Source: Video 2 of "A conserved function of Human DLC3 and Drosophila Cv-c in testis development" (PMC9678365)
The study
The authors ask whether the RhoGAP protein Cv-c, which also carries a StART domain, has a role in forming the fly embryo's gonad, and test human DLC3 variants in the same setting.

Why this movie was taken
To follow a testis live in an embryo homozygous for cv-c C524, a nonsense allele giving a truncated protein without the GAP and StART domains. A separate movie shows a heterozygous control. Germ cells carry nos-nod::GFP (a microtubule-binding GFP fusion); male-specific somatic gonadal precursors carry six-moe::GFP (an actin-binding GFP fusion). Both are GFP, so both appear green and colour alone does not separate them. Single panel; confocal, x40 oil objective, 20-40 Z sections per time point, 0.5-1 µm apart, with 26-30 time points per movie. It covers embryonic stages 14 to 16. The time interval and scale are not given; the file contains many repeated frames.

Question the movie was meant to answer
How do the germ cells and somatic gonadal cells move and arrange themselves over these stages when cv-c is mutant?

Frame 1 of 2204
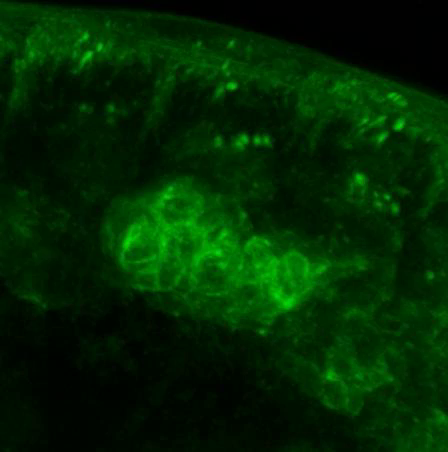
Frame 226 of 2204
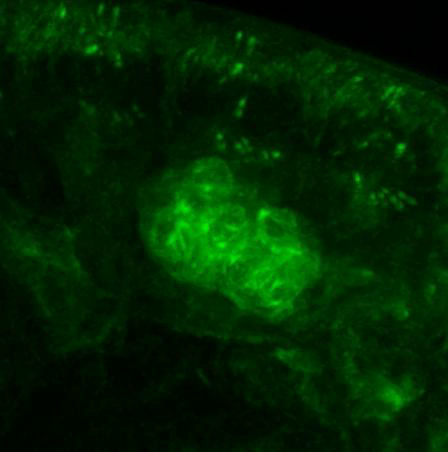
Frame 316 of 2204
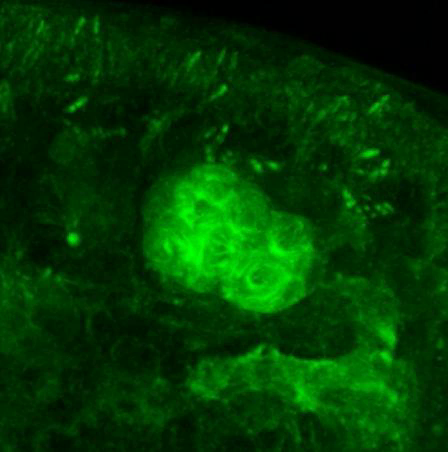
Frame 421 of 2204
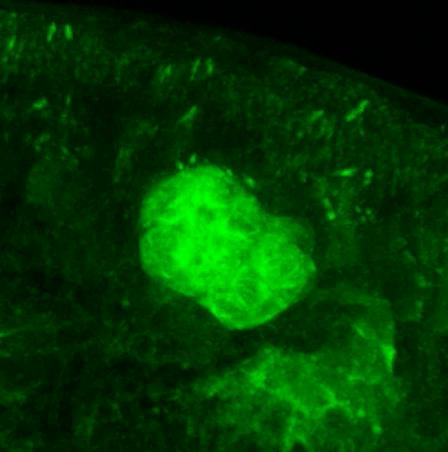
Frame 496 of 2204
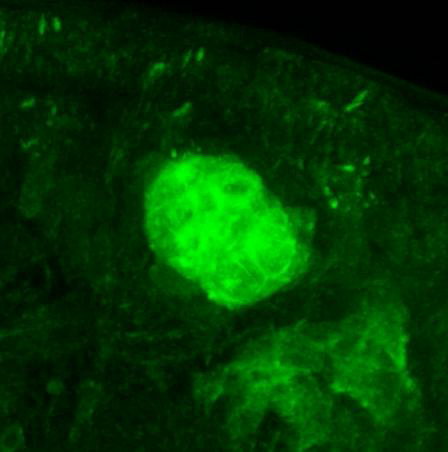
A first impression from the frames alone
The mutant testis compacts first and loses containment later. The lobed gonad shortens and becomes a fairly smooth oval by 496-501. It turns knobbly by 564-586 and has separate bulging cells by 626-901. A simple failure of assembly would not pass through a smooth compact state. Cv-c may be needed more to maintain enclosure, or unrestrained Rho contractility may help compaction and then tear or retract a weak cover. The second idea is inference: Cv-c is known to inhibit Rho1, but no tension is measured here.

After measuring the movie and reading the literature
Mutant fly testis rounds up, then loses cells
In the one cv-c mutant embryo filmed, the testis first packs into a fairly smooth oval and only afterwards becomes knobbly as germ cells push out, which the source paper itself reports.

Three limits come first. One mutant testis was filmed (1 of 1), so repetition cannot be tested. Video 3 is the same testis and begins near main frame 849, too late for a 3D view of the compact stage. And outline solidity falls late in the control as well (0.926 to 0.869), so it does not by itself separate mutant from control.

Within this cv-c C524 embryo the sequence the reader saw is real. The gonad starts elongated and waisted, rounds up into a fairly smooth oval, then grows knobs that become round germ cells. At the middle threshold, aspect ratio falls from 2.23 to 1.40 between frames 1-160 and 430-520 while solidity rises from 0.827 to 0.958, then drops to 0.911 at 621-905 and 0.841 at 1351-1741. All 19 time points at 621-905 are below the compact-phase median at each of three thresholds; below its minimum, the counts are 17, 19 and only 2 of 19. Later (1351-1741) they are 26, 26 and 25 of 26. Knob counts go from 0 to 1-2 to 3-4. The brightness step at 317-333 is earlier than the peak. A dim posterior projection is already present at 473-505.

In the control, dimming, neighbouring tissue and a gap beside the bright posterior cap lower the measured solidity; I see no protruding round cells. That contrast is visual.

Biologically, the testis can compact without Cv-c's GAP and StART domains and afterwards fails to contain its germ cells. The authors state this: normal to stage 15, compaction into a sphere, then extrusion. Fixed tissue adds gaps in E-cadherin and Neurotactin, displaced interstitial cells and broken Perlecan. Whether ensheathment is made and lost, or never properly made, is untested by the movies, and the paper uses both wordings.

The contractility idea is poorly supported: GAP-dead Cv-c rescues about 80% of testes, cv-c7 animals show no extrusion, and reducing Rho1 does not rescue. A StART-dependent, Rho-independent role in holding cells together, the authors' proposal, fits better; tension was never measured.

The nearest other work opened, on enabled, shows ensheathment kept while compaction fails. No new biological claim remains, only a weak lead that the posterior cap may be abnormal before extrusion.

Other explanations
1. Ensheathment already faulty during compaction, showing only later: about 0.4, compatible with the same shape sequence. For: interior germ cells lack E-cadherin and Neurotactin in fixed mutants; dim projection at 473-505. Against: nothing decisive. E-cadherin (shotgun) mutants fail to compact at all (as described in PMC3530444), so any early defect would be milder.
2. Excess Rho contractility helps compaction then tears the cover (the reader's second idea): about 0.04. For: Cv-c is a Rho1 GAP. Against: GAP-dead Cv-c rescues about 80% versus about 47% for wild type (read from the plot); cv-c7 hemizygotes show no extrusion; Rho1 cv-c double mutants still extrude. Tension was not measured.
3. Display, threshold or depth artefact: about 0.05. For: brightness step, near clipping, projection, only 2/19 on the strict test at the highest threshold, and the control's solidity also falls. Against: same order at three thresholds and real protruding cells in Video 3 optical sections.
4. Ordinary surface relief of a late testis: about 0.03. For: the control measurement also falls. Against: no protruding round cells in the control by eye.

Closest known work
PMC9678365 (source, opened): same embryo, same sequence stated; only a shape curve is added here.
PMC3530444 (opened in passages): enabled mutants keep germ-cell ensheathment but fail to compact, and shotgun mutants fail both; compaction and ensheathment separate there too, but in the opposite direction.
PMC1885258 (opened in passages): live imaging separates cluster association from compaction; no later loss of containment in the passages read.
PMC5854602 (found, not opened): Cv-c domain analysis and equivalence to DLC1/DLC3.
PMC5127561 (found, not opened): lola and ribbon in coalescence and compaction.
Left as new: no biological claim, only the numbers.

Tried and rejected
Solidity or knob count as a mutant-control statistic: failed, the control also falls late and its mask merges with nearby tissue, even after stronger opening. The opened-mask run reported nothing the first time and was cut short on the repeat before its last lines; the per-time-point counts were redone in a check on the original masks. Video 3 for a 3D check of the compact stage: too late. Separating cell types by brightness: both GFP, near clipping. Frames to minutes: no interval, and time-point number disagrees with Methods. Five literature searches gave nothing closer than the source.

